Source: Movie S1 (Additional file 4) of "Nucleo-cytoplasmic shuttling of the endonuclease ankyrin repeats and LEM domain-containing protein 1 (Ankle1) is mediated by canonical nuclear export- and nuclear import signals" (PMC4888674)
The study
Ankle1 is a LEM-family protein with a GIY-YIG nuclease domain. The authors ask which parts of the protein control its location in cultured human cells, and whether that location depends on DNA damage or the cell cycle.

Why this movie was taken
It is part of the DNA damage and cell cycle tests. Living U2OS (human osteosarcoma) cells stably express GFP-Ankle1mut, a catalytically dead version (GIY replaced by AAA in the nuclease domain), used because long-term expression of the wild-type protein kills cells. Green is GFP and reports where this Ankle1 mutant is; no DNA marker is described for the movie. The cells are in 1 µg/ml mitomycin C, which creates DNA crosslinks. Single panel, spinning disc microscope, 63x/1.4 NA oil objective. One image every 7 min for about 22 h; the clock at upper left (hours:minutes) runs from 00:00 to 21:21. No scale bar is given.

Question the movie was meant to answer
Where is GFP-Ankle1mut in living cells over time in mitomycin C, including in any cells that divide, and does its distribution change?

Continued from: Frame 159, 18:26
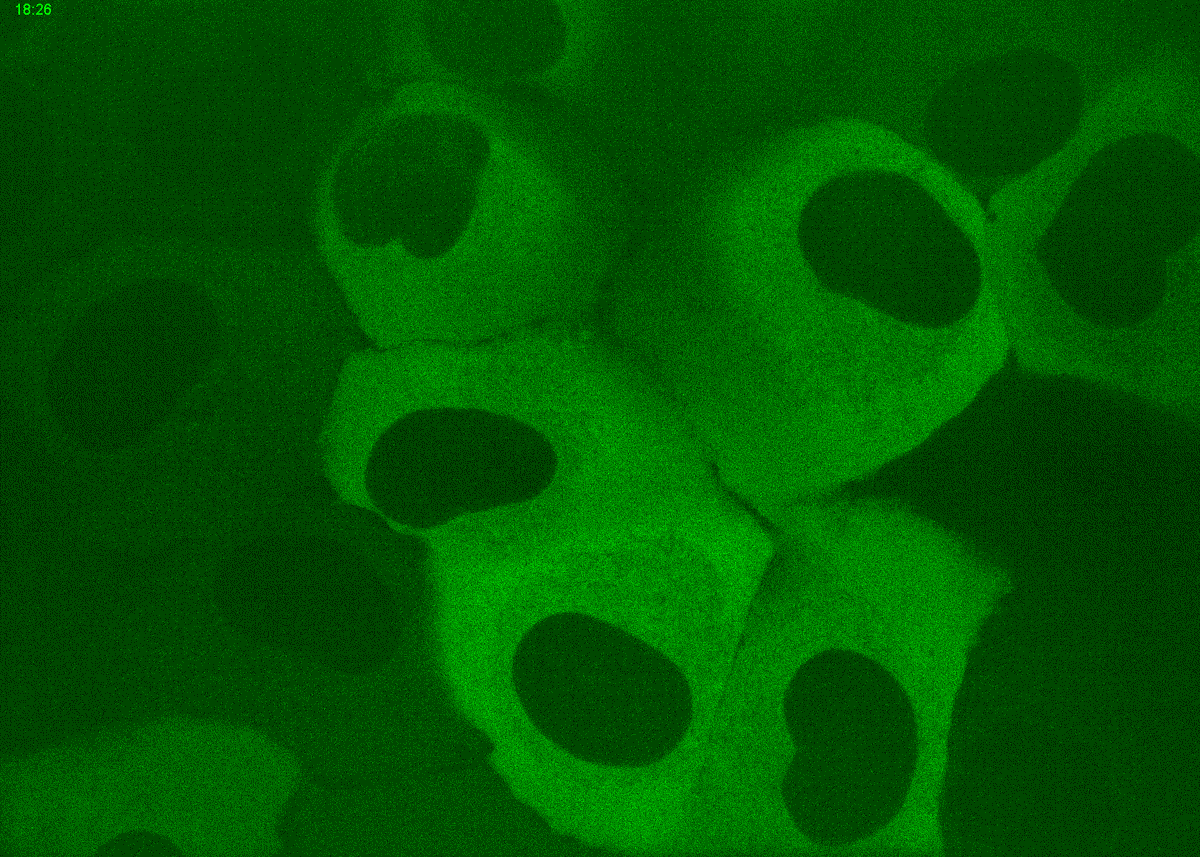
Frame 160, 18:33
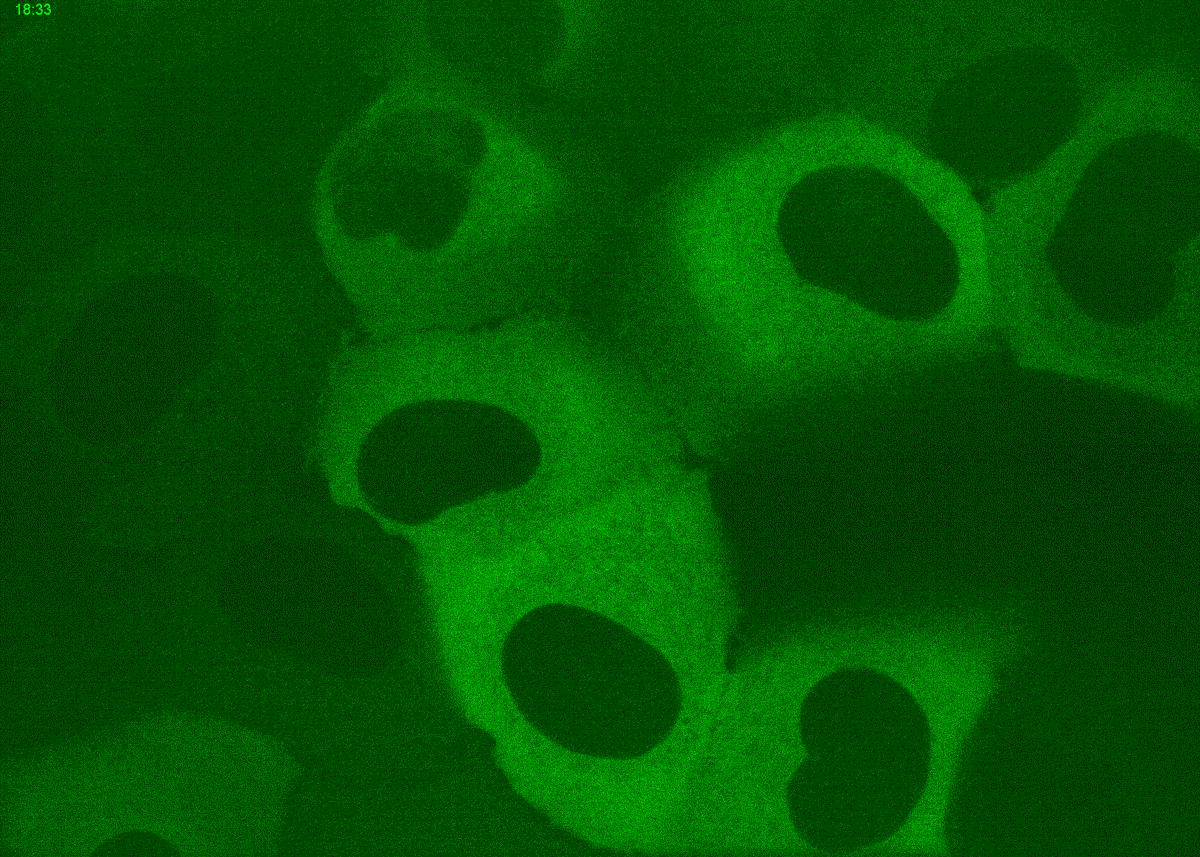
The cells around the GFP-poor area pull apart within 7 minutes, probably because a shared attachment or contact gives way under tension. The large neighbour loses the sheet that met the lower-right cell, which loses its own facing lamella, while the lower central cell's pointed corner draws back. Their nuclei move away from the opening by three to four times their usual step: the neighbour's and lower central cell's toward the daughters' side, the lower-right cell's in nearly the opposite direction. This divergence, with distant cells still and sharp, supports elastic and actomyosin recoil. The neighbour's soft edge fits a margin that has thickened as it pulled in, as at 11:19.

GFP-Ankle1mut remains outside the clear nuclei despite this pull, even as the lower daughter's nucleus regains an indentation. The upper daughter's nucleus looks patchier, but the GFP level inside it has barely risen since 18:05; contrast falls mainly because the surrounding cytoplasm dims. Import should instead brighten the nucleus, so a section grazing the edge of this cell, with cytoplasm overlapping the nucleus, remains the better explanation. The upper-edge nucleus also fades further.

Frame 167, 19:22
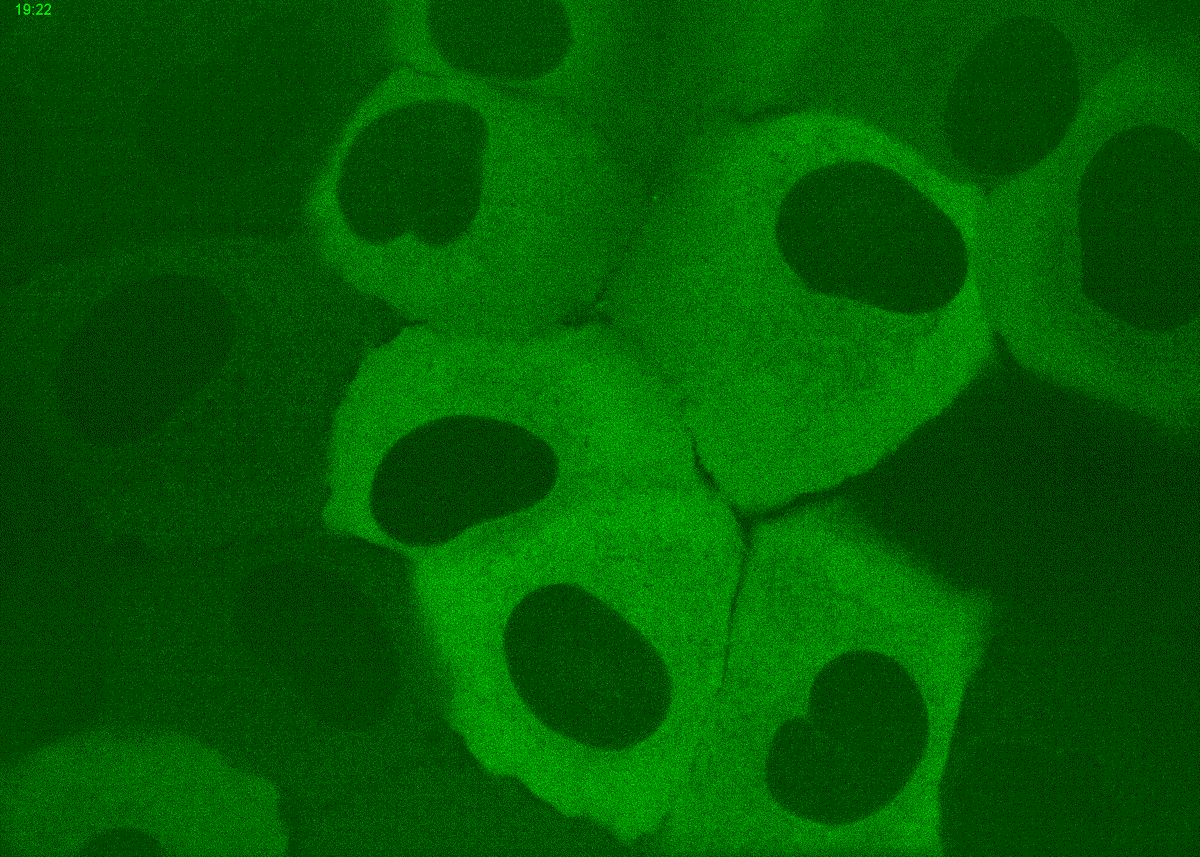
The cells around the opening close ranks again within about half an hour, and GFP-Ankle1mut stays cytoplasmic after 19 h in mitomycin C. Between 18:40 and 18:54 the large neighbour and the lower-right cell regain their sheets and meet the lower central cell at a three-way contact, which then holds almost still; by 19:22 the neighbour also borders the upper daughter again. The lower central cell's corner pushes back out, and the lower-right nucleus shifts toward the contact. Such gradual filling after a sudden release is what actin-driven re-spreading and new adhesion would give, as after the earlier retractions.

The upper daughter's nuclear haze clears over the same period, and the upper-edge nucleus regains contrast. This is the test left open earlier, and it argues against damage-driven import, which should not reverse so soon in continued mitomycin C.

The lower-right nucleus folds around a deeper, GFP-filled notch without leaking. A single notch that has been developing since about 18:26 suggests cytoskeletal squeezing rather than prophase. No tracked cell enters mitosis.

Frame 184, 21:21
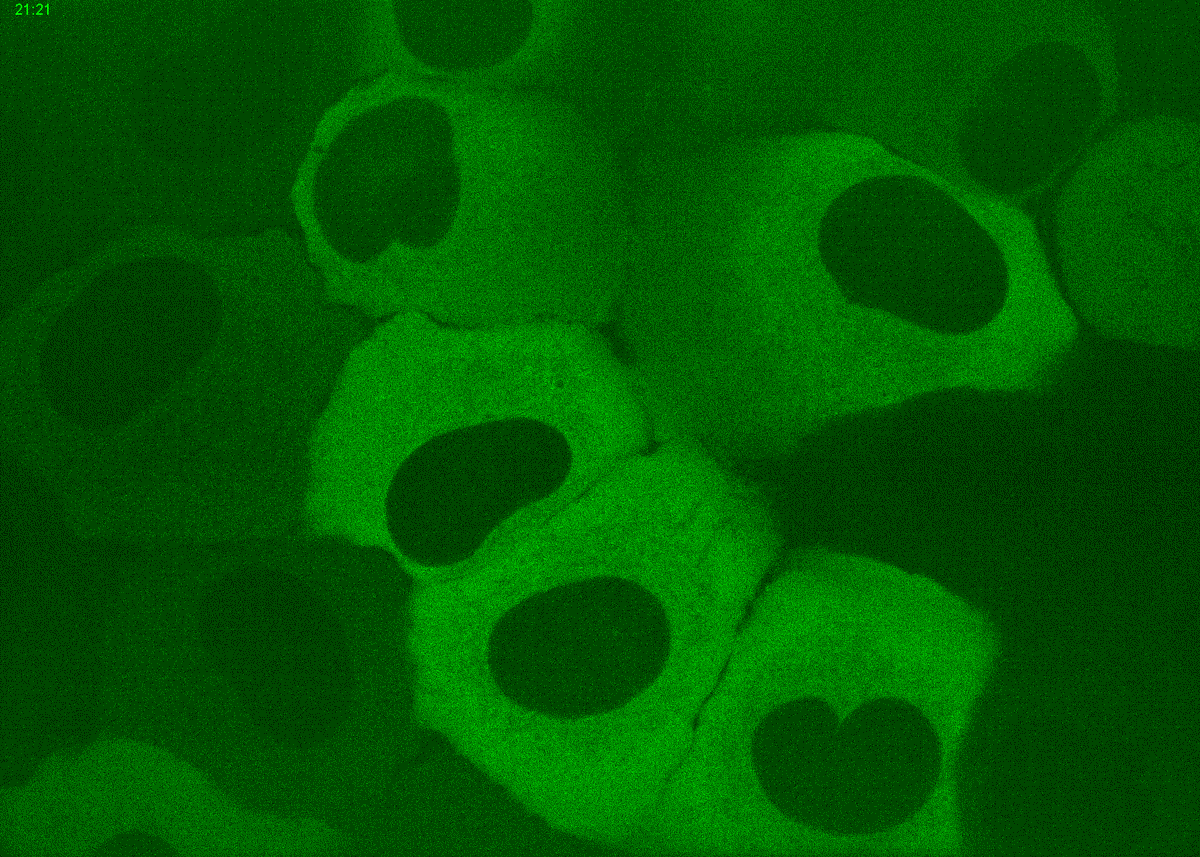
A second cell enters mitosis after more than 20 h in mitomycin C: the one adjoining the large neighbour on its outer side. At 20:18 its nucleus still excludes GFP-Ankle1mut but is deeply notched, perhaps by a late-prophase pocket. By 20:25 the envelope has broken down, GFP fills the former nuclear space and the cell has rounded. Thread-like GFP-poor gaps, almost certainly condensed chromosomes, persist at 21:21 without a clear plate. Even after long crosslinker exposure, the protein gains access without visibly accumulating on them. At least 56 min without anaphase is twice the first cell's longest possible delay; a crosslink-related delay is possible, but one cell, partly out of view, cannot show it.

In the same 7 minutes the large neighbour loses its sheet at the three-way contact and the lower-right nucleus jumps away, while distant cells stay still. Rounding may have shifted tension through the neighbour, though similar releases came earlier without mitosis. The neighbour then moves its nucleus and a pointed corner toward the rounded cell. It partly re-spreads but has not regained its lower-right link by 21:21.

The interphase nuclei still exclude GFP, including the lower-right cell's now heart-shaped one. The upper daughter's nuclear haze returns around 20:00-20:40 as its cytoplasm dims, then largely clears. A faint patch inside the lower daughter's nucleus at 20:04-20:11 is gone by 20:39, more like a passing dimple in the envelope than a damage focus.

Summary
U2OS cells keep GFP-Ankle1mut in the cytoplasm while their nuclear envelope is intact. The fusion is probably too big to diffuse freely through pores; other work attributes the cytoplasmic location of Ankle1 to CRM1-dependent export (PMC10131833). Through 21 h in mitomycin C, clearly focused interphase nuclei stay dark, even when squeezed or notched. Passing haze and a few faint specks inside some nuclei fit cytoplasm overlapping or folded into the nucleus, not general import.

Mitosis removes the barrier. One cell's envelope breaks down between 02:55 and 03:02, and GFP fills the former nuclear space without visibly concentrating on the chromosomes. A plate forms by 03:16, anaphase is under way at 03:23, the daughters are separate by 03:30, and their nuclei are GFP-poor by 03:44. These nuclei then grow while excluding the protein to the end. A second cell is mitotic by 20:25 and still shows GFP-excluding chromosome threads at 21:21.

Meanwhile the cells crawl and pull on one another. The large neighbour's thin sheet lets go within 7 minutes at 08:17, 11:19, 12:01, 15:17, 16:34, 18:33 and 20:25, and adjoining nuclei recoil while distant cells stay still. It usually re-spreads, at least partly, over roughly half an hour. Tension released by failed contacts and actin-driven re-spreading probably explain this. Whole-field focus changes are separate, as at 06:11.

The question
GFP-Ankle1mut is cytoplasmic throughout interphase, and its distribution changes only in mitosis, when it spreads through the cell and is then excluded again from the daughter nuclei. The movie answers this clearly at this resolution: 00:00, 11:12, 17:16 and 21:21 show interphase exclusion, 03:02-03:23 and 20:25-21:21 mitotic mixing, and 03:44-05:43 renewed exclusion.

It answers the damage question only partly. Mitomycin C caused no visible general nuclear accumulation, but there is no damage marker or untreated control here, and brief shuttling or weak chromatin binding would be missed. Without a cycle marker, S and G2 cannot be told apart. The mutant may also not represent the active enzyme.

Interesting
1. The first division shows no GFP focus between the daughters, although GFP-tagged human ANKLE1, including a different catalytically dead mutant (Y453A), is reported at the midbody of fixed U2OS cells (PMC10131833). Bright cytoplasm, a thin section and 7-min steps could hide it. Confidence in a real absence is low; Z-stacks with a midbody marker would test it.

2. The upper daughter's nucleus reforms with clefts, and one is still visible at 21:21, whereas its sister's cleft smooths within an hour. Uneven envelope closure, perhaps around missegregated chromosomes, could leave a lasting fold. The cleft is clear, its cause a guess. DNA and lamin markers, with and without mitomycin C, could separate these causes.

3. The second mitotic cell goes at least 56 min without visible anaphase, whereas the first began anaphase 14-28 min after envelope breakdown. Crosslinked or under-replicated DNA might delay division after long exposure. With one cell at the edge of view, confidence is very low; timing many histone-labelled cells, treated and untreated, would test it.

4. The lower central cell shows a faint speck at the same end of its nucleus, on and off from 05:15 to about 12:36. A cytoplasm-filled envelope infolding is likelier than a repair focus, because the speck is nearly solitary and does not multiply. A lamin marker and a damage marker would decide.

